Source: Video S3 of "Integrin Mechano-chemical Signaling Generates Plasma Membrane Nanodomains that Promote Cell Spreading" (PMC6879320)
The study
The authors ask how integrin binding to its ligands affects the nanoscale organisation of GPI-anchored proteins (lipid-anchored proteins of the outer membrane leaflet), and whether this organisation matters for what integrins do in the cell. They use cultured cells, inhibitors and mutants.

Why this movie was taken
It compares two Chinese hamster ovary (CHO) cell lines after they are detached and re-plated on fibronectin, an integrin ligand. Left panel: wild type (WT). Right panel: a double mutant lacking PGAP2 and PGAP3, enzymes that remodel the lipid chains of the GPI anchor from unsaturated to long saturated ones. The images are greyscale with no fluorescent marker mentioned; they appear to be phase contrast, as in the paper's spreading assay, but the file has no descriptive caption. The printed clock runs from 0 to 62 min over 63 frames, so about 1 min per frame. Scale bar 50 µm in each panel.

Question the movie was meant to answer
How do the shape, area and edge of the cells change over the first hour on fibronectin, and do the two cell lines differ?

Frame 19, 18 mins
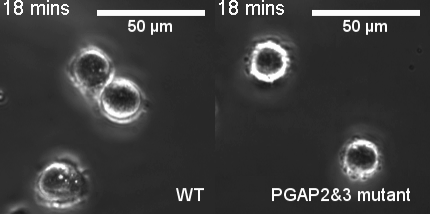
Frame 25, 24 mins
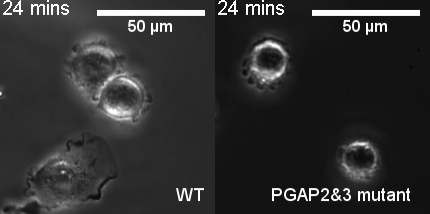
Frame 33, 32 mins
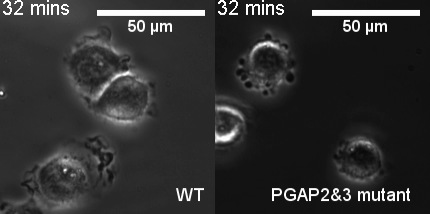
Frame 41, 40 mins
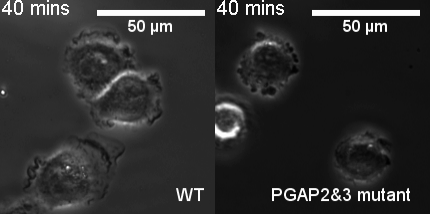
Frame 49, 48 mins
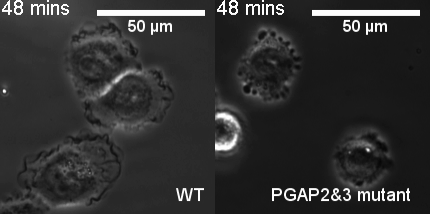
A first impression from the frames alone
Mutant knobs up to 4 µm appear within about 2 min, then stay fixed in place for minutes, unlike a classical bleb cycle. Seen: the large knob is absent at 28 min and present at full size by 30 min. At 30, 31, 32 and 33 min it stays at the same site and size with almost no displacement, and a dark knob is still near there at 35-40 min, about 2 µm further out. Two knobs on the other side are also fixed from 30 to 32 min. Established: dynamic blebs usually expand in tens of seconds, rebuild a cortex and retract within about 1-2 min. Inference: the knobs may be blebs that fail to rebuild or contract a cortex, blebs held by adhesion to fibronectin, or dense actin-filled knobs rather than blebs. Stalled retraction would be a more specific defect than simply more blebbing, and could follow from weak coupling between remodelled GPI anchors, inner-leaflet lipids and cortical actin. One cell only, and at 1 frame per min a knob could be replaced at the same site.

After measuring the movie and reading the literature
Large knobs on one mutant cell last minutes
In one mutant hamster cell spreading on fibronectin, large round knobs appear within a minute and 21 of 30 stay traceable for four minutes or more before being lost, but the movie cannot show why or whether normal cells differ.

What cannot be tested comes first. The movie has one frame per minute, no marker, no rescue cell, and clear round knobs on only one of two attached mutant cells. Cause, cortex state, contact with fibronectin and any genotype effect are therefore open.

What is seen: the large flank knob is missing at 29 min and full size at 30 min, then stays within half a micrometre for three frames; two knobs opposite do the same. No frames are duplicated and the background is steady.

It is not one knob to 40 min. Its area runs 7.3, 6.9, 7.1, 6.3, 5.2 µm² over 30-34 min; at 35 min a larger two-lobed shape sits 1.7 µm further out, and by 37 min the dark mass is another lobe. The other three sites followed also shrink or vanish within five frames.

Is dwell general in this cell? For large knobs, largely yes: 21 of 30 tracks last four frames or more, median five, with a median of four frames near full contrast. Selecting on peak size lengthens this set; knobs of all sizes have median two frames, and the rim pattern largely decorrelates by three to four minutes. Only 13 of 27 large tracks fade before they are lost, so smooth retraction is shown for a minority. New large knobs start near lost ones in 12 of 29 cases against 5.7 expected by rotation (p=0.0045), 10 of 12 further out; broken links and the spreading rim contribute.

Wild type does not decide it. Weak detections give similar short lifetimes (n=24), and one pale WT protrusion lasts about eight frames, but WT has almost no knobs of comparable contrast, so there is no matched control.

Published cycles are 10-30 s expansion and 1-2 min retraction. The large knobs appear slower than that, unless blebs are replaced in place between frames, which three near-identical frames of the flank knob make unlikely but do not exclude. Blebs stabilised without retraction are known in migrating cells, and blebs come first after seeding in mesenchymal precursors.

The paper already calls this bleb-based spreading and cites this movie; Figure 7 and Figure S7 with its legend plot area, adhesions and lipids, not bleb lifetime. New here is only a minute-scale dwell of large knobs in one cell. The best reading is long-cycle blebbing during spreading; stalled retraction caused by abnormal GPI anchors is an inference with no direct test.

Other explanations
1. Ordinary 1-2 min blebs replaced at the same sites between frames: about 20%. For: 12 of 29 ends re-form close by; most small knobs turn over in 2 frames. Against: A is nearly identical in three successive frames.
2. Mutant-specific stalled retraction from weak membrane-cortex coupling: about 12%. For: large-knob dwell. Against or missing: knobs A-D do shrink; WT comparison is nearly empty. By detector at any size, WT median is also 2 frames, 17% last 4 or more (n=24), and one WT protrusion lasts frames 25-32, but that is 1 event, paler, and its contrast peaks at 0.44, below the large-knob cut. So WT neither supports nor refutes. No rescue cell.
3. Dense actin-filled knobs or ruffles: about 7%. For: many knobs do not fade gradually. Against: round and full-size within one frame for A.
4. Frame duplication, focus or display artefact: about 1%. Against: checks.
Adhesion-held knobs would be a cause within the best explanation or rival 2; untested.

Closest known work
Nearest: PMC6879320 (source, opened): same movie, same cells, already called bleb-based spreading. What is left as new: only the minute-scale dwell of large knobs in one cell and the outward re-budding.
PMC4632591 (opened): expansion 10-30 s, retraction 1-2 min; same kind of cycle, shorter; a model.
PMC4773234 (opened): only blebs on initial seeding of mesenchymal precursors; retraction about 2 min, not always occurring in migrating cells; no GPI mutant.
PMC3989058 (opened): in migrating cells blebs are often stabilised without significant retraction, so long-lived blebs are a known class.
PMC11378911 (opened): Rho, ERM and blebbing; no lifetimes used.
Not opened: Norman et al. 2010 and 2011 on blebbing in spreading cells (seen only in reference lists; not found by searches 20, 35) and PMC2064524 (not in the open collection). They may report similar lifetimes. Search 18 for PGAP2/PGAP3 and blebs found nothing relevant.

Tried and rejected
One knob from 30 to 40 min: rejected. My own first reading, that knobs generally turn over in 2-3 min and retract: narrowed, because large knobs have median 5 frames and only 13 of 27 fade first. My first statement that WT protrusions last as long: narrowed to 1 hand-followed event plus 24 weak detections; at the stricter contrast WT has only 0.2 blobs/frame (n=4), and the right WT site becomes a ruffling edge. Kymograph comparison between cells: WT upper and lower mutant cells decay more slowly than the upper mutant, but shading and ruffles contribute, so not used as lifetime. Wide linking gate: chains neighbours into tracks of up to 25 frames, so not used. Duplicated frames and drift: rejected.

